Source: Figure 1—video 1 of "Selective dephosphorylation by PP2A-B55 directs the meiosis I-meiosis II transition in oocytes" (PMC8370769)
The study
The authors use oocytes of the sea star Patiria miniata, which are arrested in prophase I until the hormone 1-methyladenine restarts meiosis. They collect oocytes from the arrest through both meiotic divisions, fertilization and first embryonic cleavage, and measure protein and phosphorylation levels, asking how the stages are controlled.

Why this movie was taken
It is part of the basic description of the culture system, made alongside fixed time-course samples. It is a time-lapse of many living oocytes in one field; it appears to be transmitted light, and no fluorescent marker, construct or drug is mentioned. The caption says a zoomed-in view of a single oocyte is on the left, but the two frames checked show only one wide field with black side bars, so the layout may change during the movie. Scale bar 200 µm. No clock is printed; frame interval, total duration, and times of hormone and sperm addition are not stated for this movie.

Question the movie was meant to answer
How do individual oocytes change over time, and how does the timing compare between oocytes in the same culture?

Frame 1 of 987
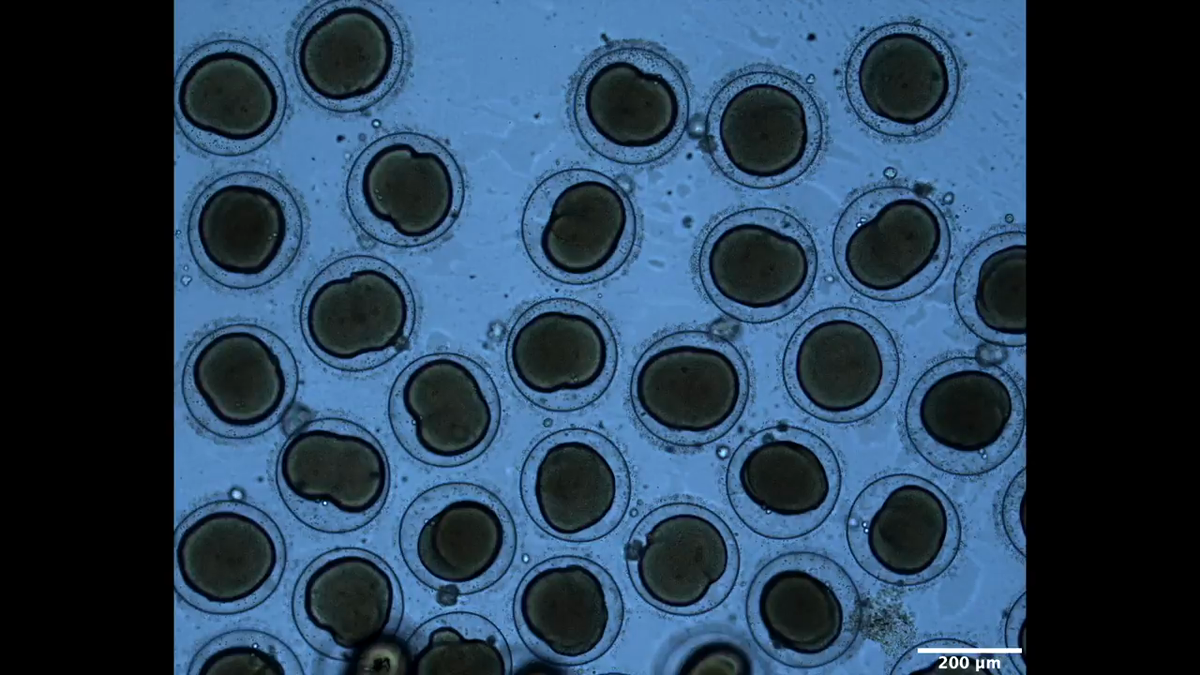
A sea star oocyte waits in prophase I with a large nucleus, the germinal vesicle, until 1-methyladenine activates Cdk1–cyclin B. The nucleus then breaks down, two very unequal divisions discard polar bodies, and the fertilized egg enters mitosis and cleaves. In this species a large maternal store supports these steps with little new transcription, so kinases, phosphatases and regulated translation and degradation probably set the timing. The study measures those changes in pooled samples, which makes synchrony between individual cells important.

These cells are already well past the arrest. Nearly every one lies inside a raised fertilization envelope, the barrier built when sperm-triggered calcium release drives cortical granule exocytosis, and no germinal vesicle shows through the yolky cytoplasm. Many zygotes, about 180 µm across, are elongated or notched, often more deeply on one side. This fits early first cleavage, with an actomyosin furrow probably starting at the animal pole, near the spindle. Others look nearly round: they may be slightly behind, or cleaving along the line of sight. A single frame cannot exclude transient cortical deformation, so deepening notches would be the test. One lobed cell at the lower edge may be dividing abnormally.

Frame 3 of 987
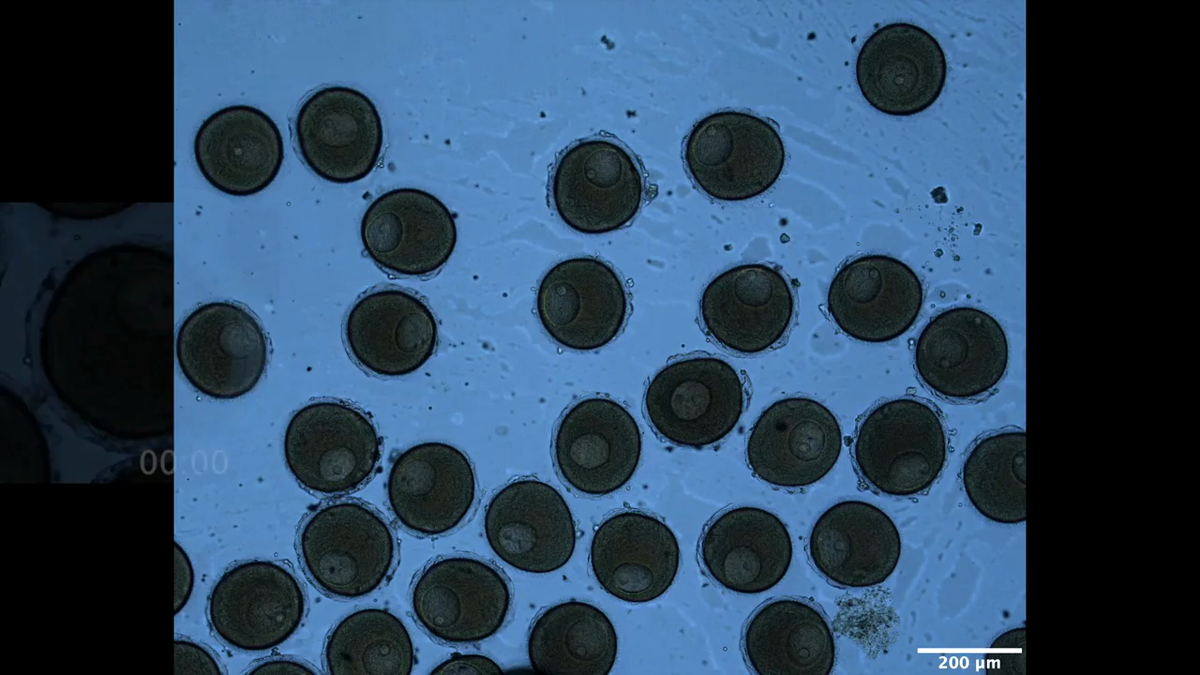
These oocytes are in prophase I arrest. Nearly every whole cell keeps an intact germinal vesicle, roughly 70 µm across in a cell of about 175 µm, clear because it excludes yolk, and often with a visible nucleolus. The developing cells of the first note did not turn back into oocytes: that frame was evidently a later-stage preview, so its "well past the arrest" does not describe the start, where the clock now reads 00:00.

The germinal vesicle usually sits against the cortex, marking the future animal pole where the meiotic spindle will form; apparently central ones are probably seen along that axis. Only a thin, ragged coat surrounds each cell, with no raised envelope, so there is no sign of fertilization. In sea star oocytes, Myt1's inhibitory phosphorylation holds Cdk1–cyclin B inactive until 1-methyladenine signalling shifts the balance toward Cdc25. The shared intact nucleus gives a uniform baseline for comparing when each oocyte breaks it down.

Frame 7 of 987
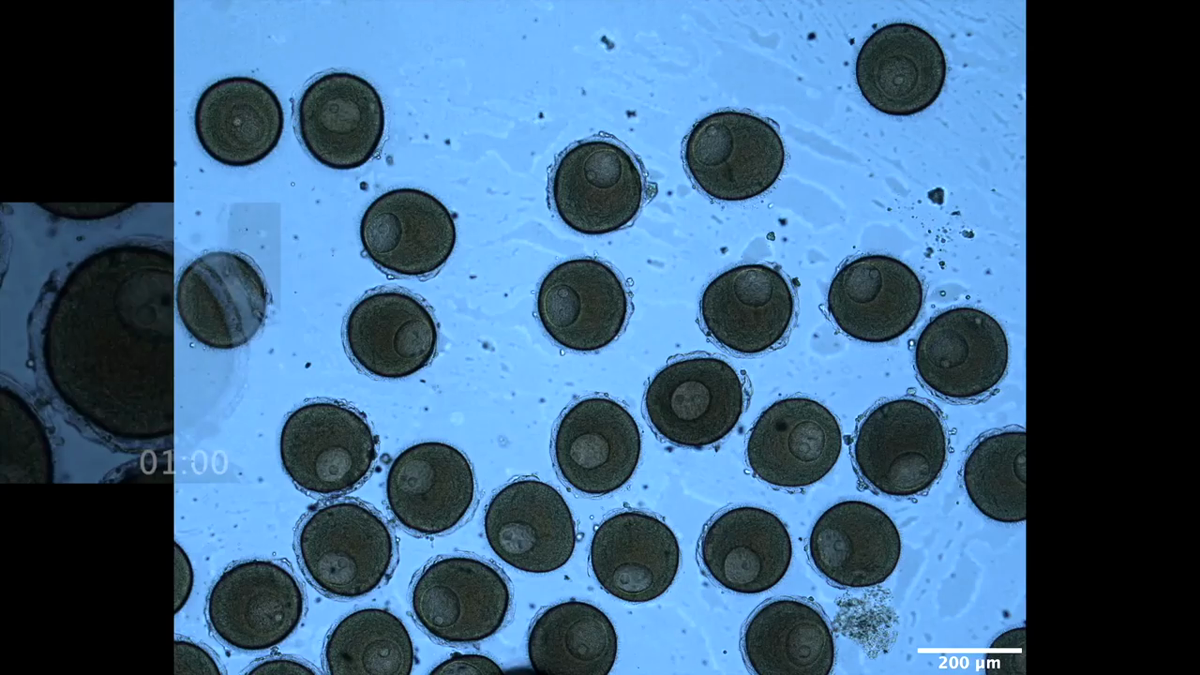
The oocytes remain in prophase I: germinal vesicles stay smoothly bounded wherever they can be clearly followed, and nucleoli are still visible in many. No nucleus has begun to break down and no fertilization envelope has risen. The clock advances from 00:00 to 01:00, probably one minute.

This does not show whether 1-methyladenine is present. In other sea star oocytes, the hormone acts through Gβγ, PI3K and SGK, which phosphorylates Cdc25 and Myt1 and so activates Cdk1–cyclin B (PMC7072822), but the nuclear envelope breaks down only many minutes later. An intact nucleus could therefore mean continued arrest or the silent start of signalling.

Three loosely settled oocytes along one edge drift by roughly 25–95 µm while most of the others move less than 1 µm, which suggests passive movement in fluid, since these cells do not crawl. The apparent band across one of them is the fading zoomed view laid over it, not a cleavage furrow.

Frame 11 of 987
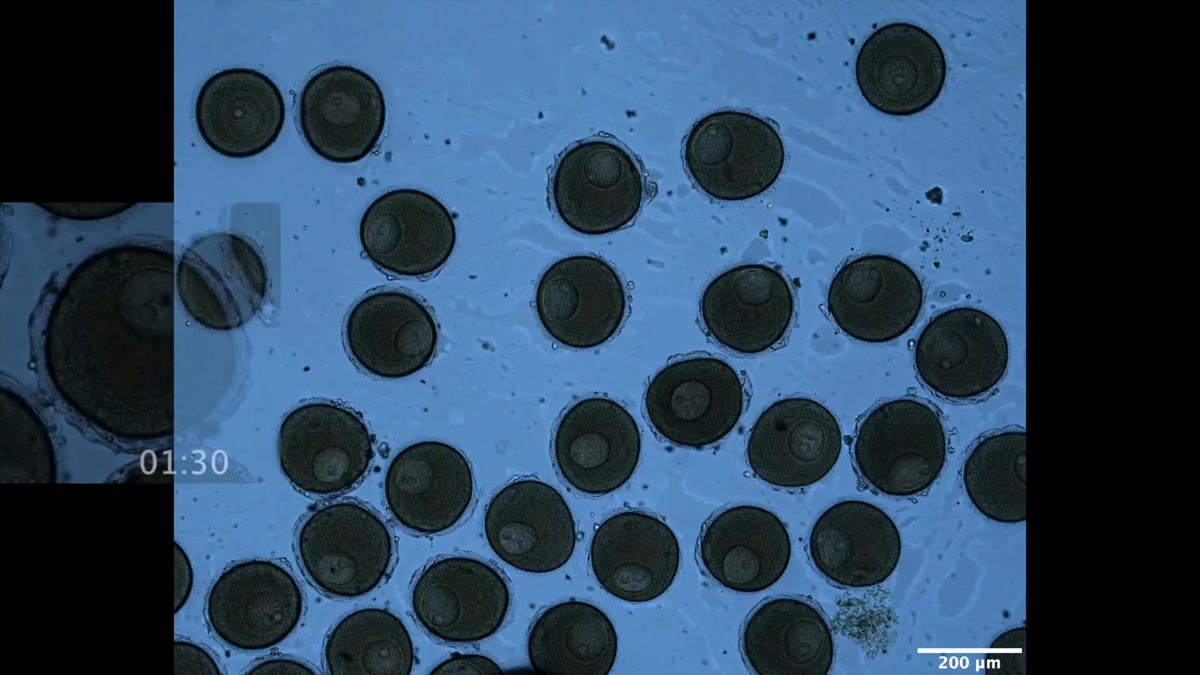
The oocytes remain in prophase I. Between 01:00 and 01:30, germinal vesicles keep their size, smooth edges and off-centre positions in the cells that stay put, and nucleoli are still visible in many. None has begun nuclear breakdown, and no fertilization envelope has risen. The whole field returns to its starting brightness after a brief bright interval, background included, so this is not a change in yolk or nuclear contrast.

The unchanged edges suggest that the nuclear envelope and lamina are still intact, so Cdk1–cyclin B has probably not crossed its activation threshold in any cell. Hormone signalling upstream could already be under way without showing here.

The loose oocytes along one edge still drift, but now by only about 15–35 µm, as expected if a fluid current is dying down. The clock has gained 90 units in eight frames. Read as minutes and seconds, that rate would give a movie of between two and a half and three hours, a plausible span for meiosis and first cleavage.

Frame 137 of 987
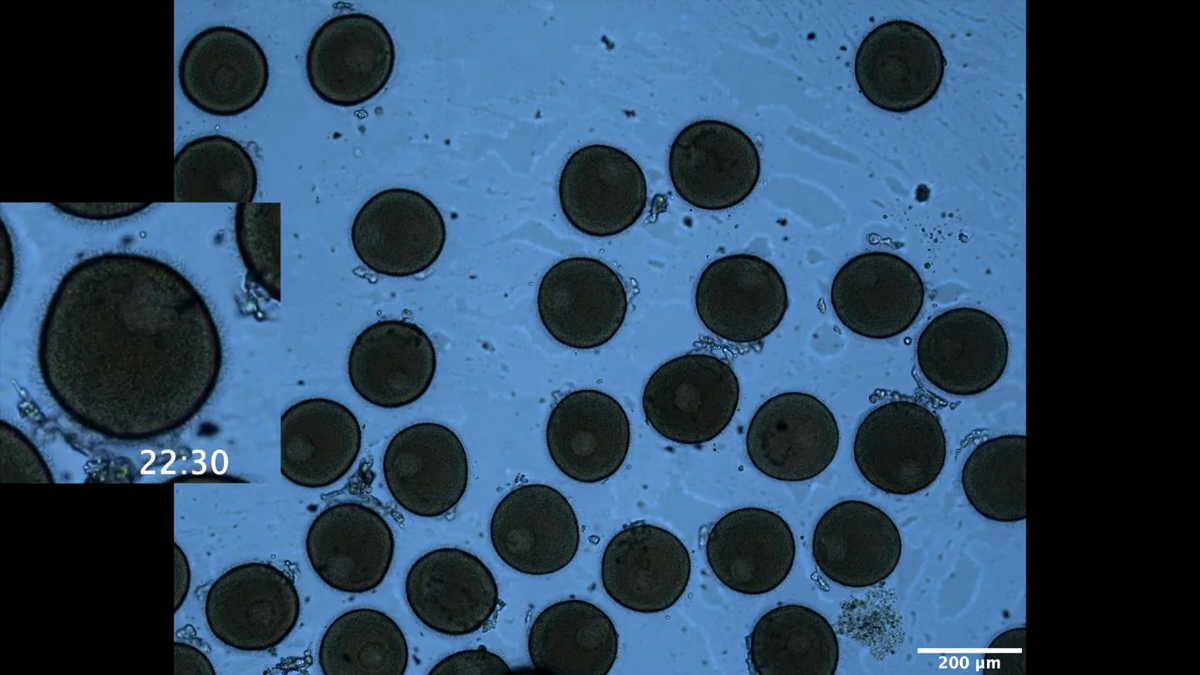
The oocytes have left prophase I and undergo germinal vesicle breakdown together. Surfaces change first: oocytes grow steadily more angular from about 06:00, while every nucleus that can be followed still has a crisp rim, and are most irregular at 14:00–15:30. Nuclear rims then blur between about 14:30 and 17:00; the magnified oocyte's is sharp at 15:00 and gone by 17:00. The pale area shrinks from about 70 to 50 µm and fades by 22:30, probably as yolk-poor nucleoplasm mixes with cytoplasm. That nearly all lose the rim within a few minutes suggests that Cdk1–cyclin B crosses its threshold almost together. In other sea star oocytes, an Arp2/3-nucleated actin shell ruptures this envelope (PMC7028370), which is not resolved here.

As the rims dissolve, the oocytes round up again. Other sea star oocytes also change shape at entry into meiosis I (PMC5636809). The earlier angularity may reflect a softened cortex, or pulling by the coat; the coat, probably follicle cells, peels into clumps from about 17:00, leaving a fine fringe that may be jelly. No fertilization envelope or polar body is visible.

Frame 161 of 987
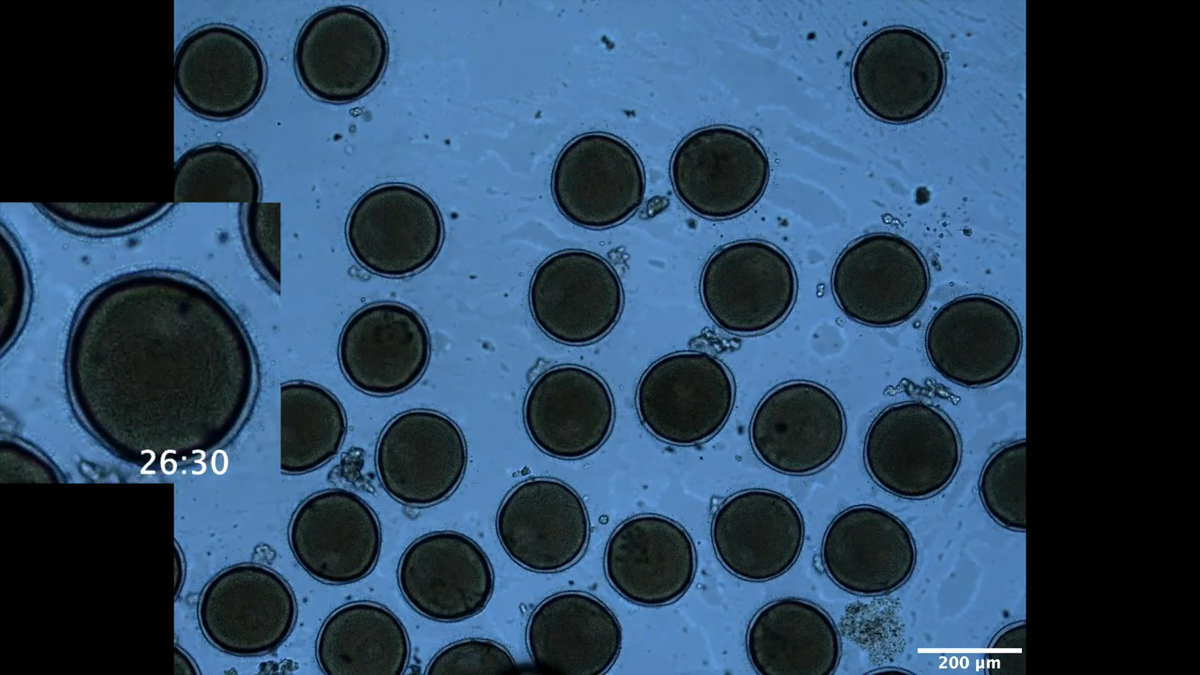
The eggs have been fertilized and are building their envelopes while still in meiosis. At 23:00 each surface is smooth. Rims begin to double around 24:00, and by 26:30 nearly every cell has a separate outer layer with a gap of about 5 µm, though a few gaps remain narrow. In other sea star eggs, sperm trigger PLCγ, IP3 and a calcium wave. Cortical granules then release proteases that detach the vitelline layer, and hydrating material that draws in water and lifts it, giving a lasting barrier to extra sperm. The eggs begin to drift together at 23:00–24:00, at about 7 µm per minute compared with 2–3 before, so fluid carrying sperm may have been added about then, although the drift continues and does not fix the moment. Spontaneous activation would hardly be this synchronous.

The fine fringe stays outside the lifted layer, supporting jelly. The pale nuclear remnants fade further, probably as nucleoplasm mixes with yolky cytoplasm. No polar body is visible, so sperm entry apparently fell between nuclear breakdown and the first meiotic division.

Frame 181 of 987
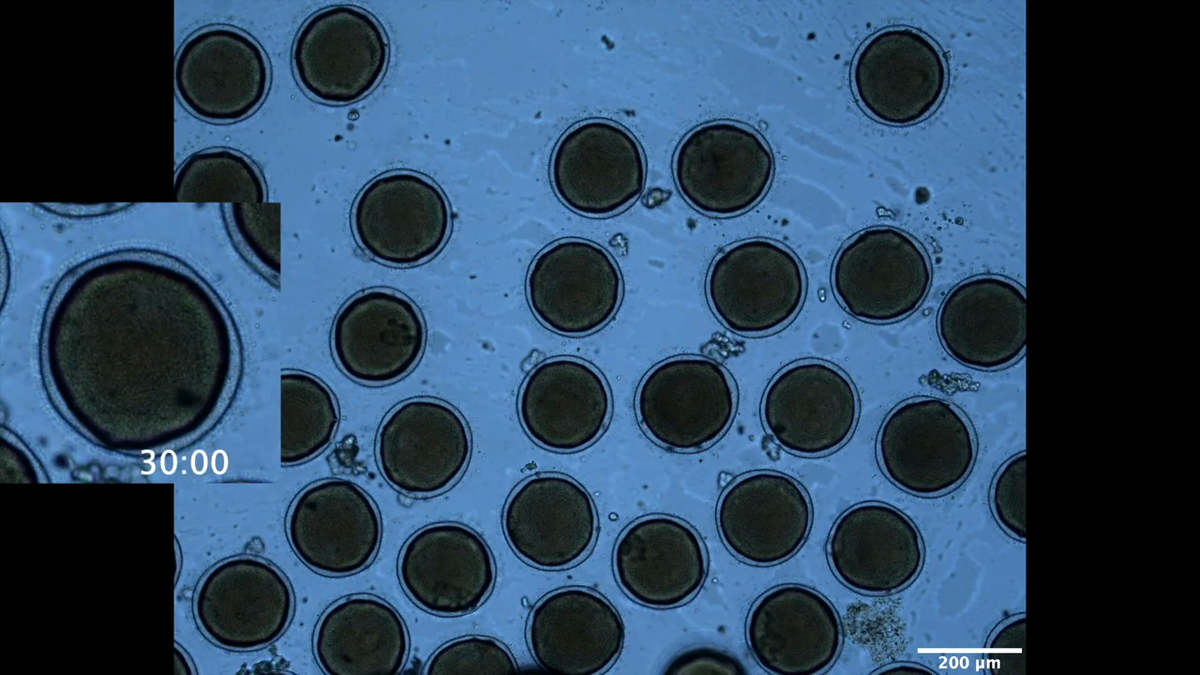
The zygotes are lifting their fertilization envelopes, still without a visible polar body. Between 26:30 and 30:00 the perivitelline space widens steadily from about 5 to 8 µm, and the eggs that lagged now have clear gaps, so their delay was a matter of minutes. The envelope moves outward while the egg keeps about the same diameter, as expected if secreted cortical granule material swells with water rather than the cell shrinking. In other echinoderm eggs, the envelope is then crosslinked and hardened, which is not visible here.

Several eggs develop flattened stretches or small corners. Two become pointed. In one, a sharp tip reaches almost to the envelope from about 26:30 onward; the other grows a blunter point by about 28:30. Each could be a fertilization cone or a remaining attachment. Cortical remodelling after exocytosis could explain the rest; only a lasting bud at such a site would indicate a polar body.

The fringe still surrounds the envelope, and the pale nuclear remnant is almost gone in the magnified egg.

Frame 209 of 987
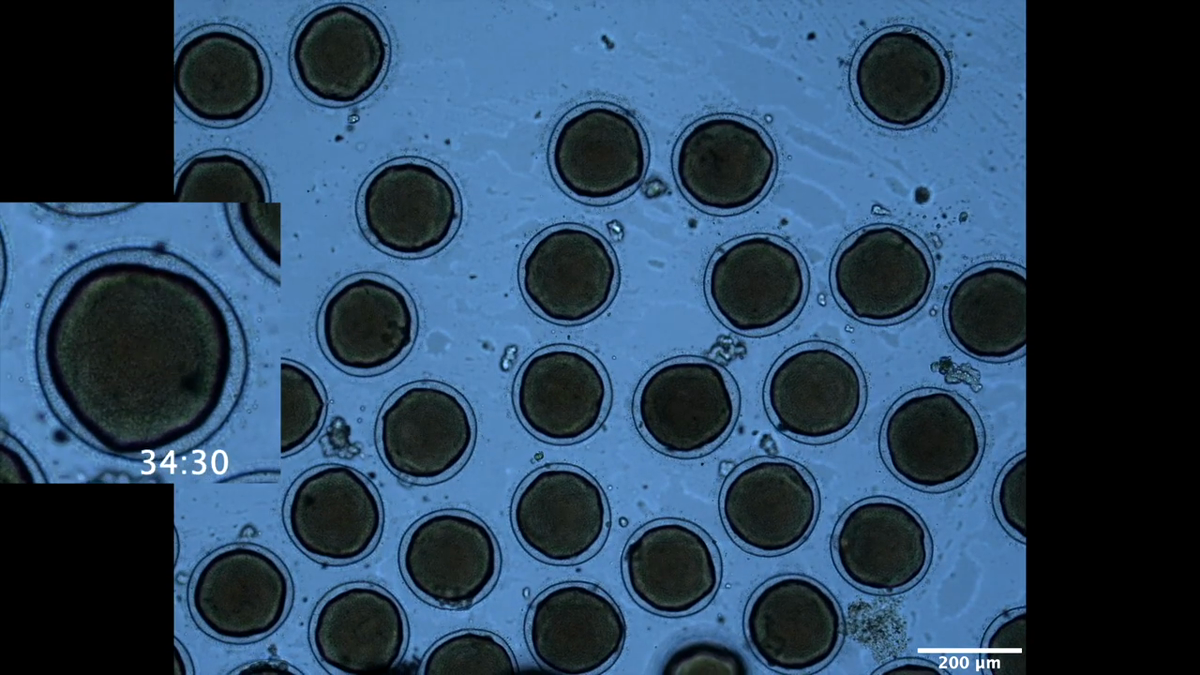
The zygotes are still in meiosis, and their perivitelline spaces keep filling while the cell surfaces become more uneven. The magnified egg's gap widens from about 7 to 11 µm between 30:00 and 34:30, while the egg itself stays about the same width, so the secreted material is probably still hydrating, or the envelope still yielding.

Flat stretches and blunt corners become clearer on many eggs, including the magnified one, especially from 33:00 onward. Because facets arise in so many cells at once, a stage-linked change in cortical actomyosin or uneven tethering to the lifting envelope is more likely than injury; these frames cannot separate the two. Both pointed eggs keep their tips, so the projections are not passing flickers. In the sharper one the tip still reaches the envelope as the gap widens, which favours a tether there, though a fertilization cone remains possible.

In one egg, dark clumps move from inside the outline to its margin, probably through rotation within the envelope. They are not a convincing polar body, and no egg yet shows one clearly, consistent with a first meiotic division that is not complete.

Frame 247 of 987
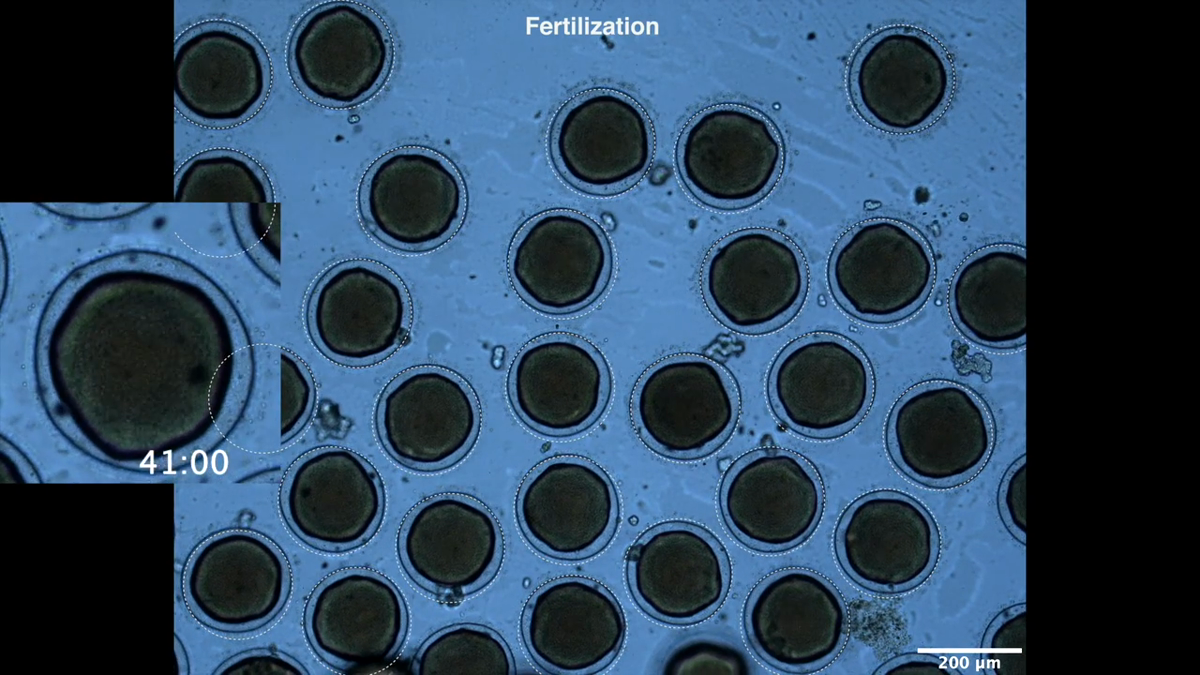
The zygotes remain in the long first meiotic division, while their envelopes lift more slowly. The magnified egg's perivitelline space grows from about 11 to 14 µm between 34:30 and 41:00, about half the earlier rate, while the egg keeps its width. Hydration of the secreted material is probably slowing as the envelope stretches, and in other echinoderms the envelope also hardens.

The authors' "Fertilization" label and dotted rings now mark almost every egg, supporting the earlier reading of the envelopes. They appear over ten minutes after the rise began, so they do not time sperm entry.

Facets and blunt corners become slightly stronger without forming a furrow or pinching off a bud, so they look like a sustained cortical state rather than division. The egg with the sharper tip lets go: a fine strand still reaches the envelope at about 36:30, the tip is blunt by 37:30 and only a rounded corner remains at 41:00, as expected if an attachment broke. The other pointed egg keeps its tip. The dark clumps on one egg finish moving beyond its margin and come to rest near its envelope, so they were probably outside material carried by rotation. No polar body is clear.

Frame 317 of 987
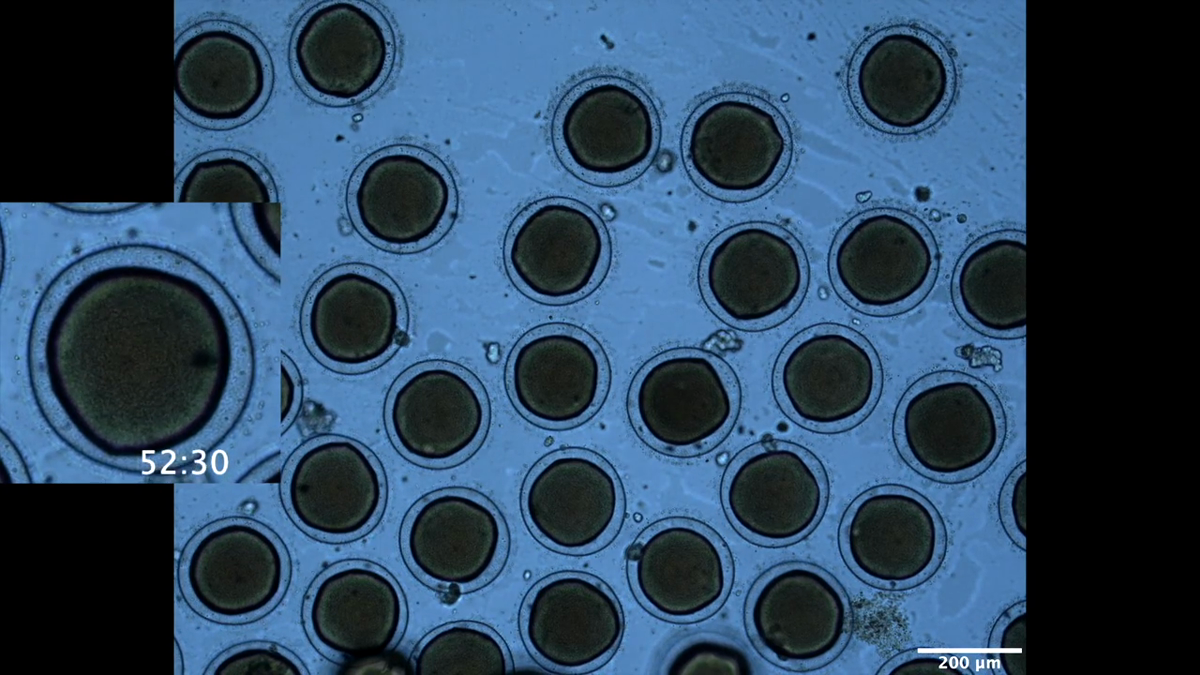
The zygotes are still in meiosis I, probably while the spindle forms or holds its chromosomes at the cortex, a step these yolky cells hide. No bud pinches off in any clearly visible zygote between 41:00 and 52:30, so there is still no evidence that the first polar body has formed.

The envelopes are approaching a steady size. The magnified zygote's gap widens only from about 14 to 17 µm in over eleven minutes, which supports an approaching balance between hydrated secretions and a stiffening envelope.

The cortex is quietly changing. Facets are strongest across the culture at about 44:00–48:00 and then begin to ease. The magnified zygote and several others lose some of their sharp corners and become rounder, while others stay faceted and the remaining pointed egg keeps its tip. The earlier "sustained" facets are therefore partly reversible, through recovering cortical tension or loosening attachments to the envelope. The dark spot in the magnified zygote stays within its outline, so it is not an emerging polar body.

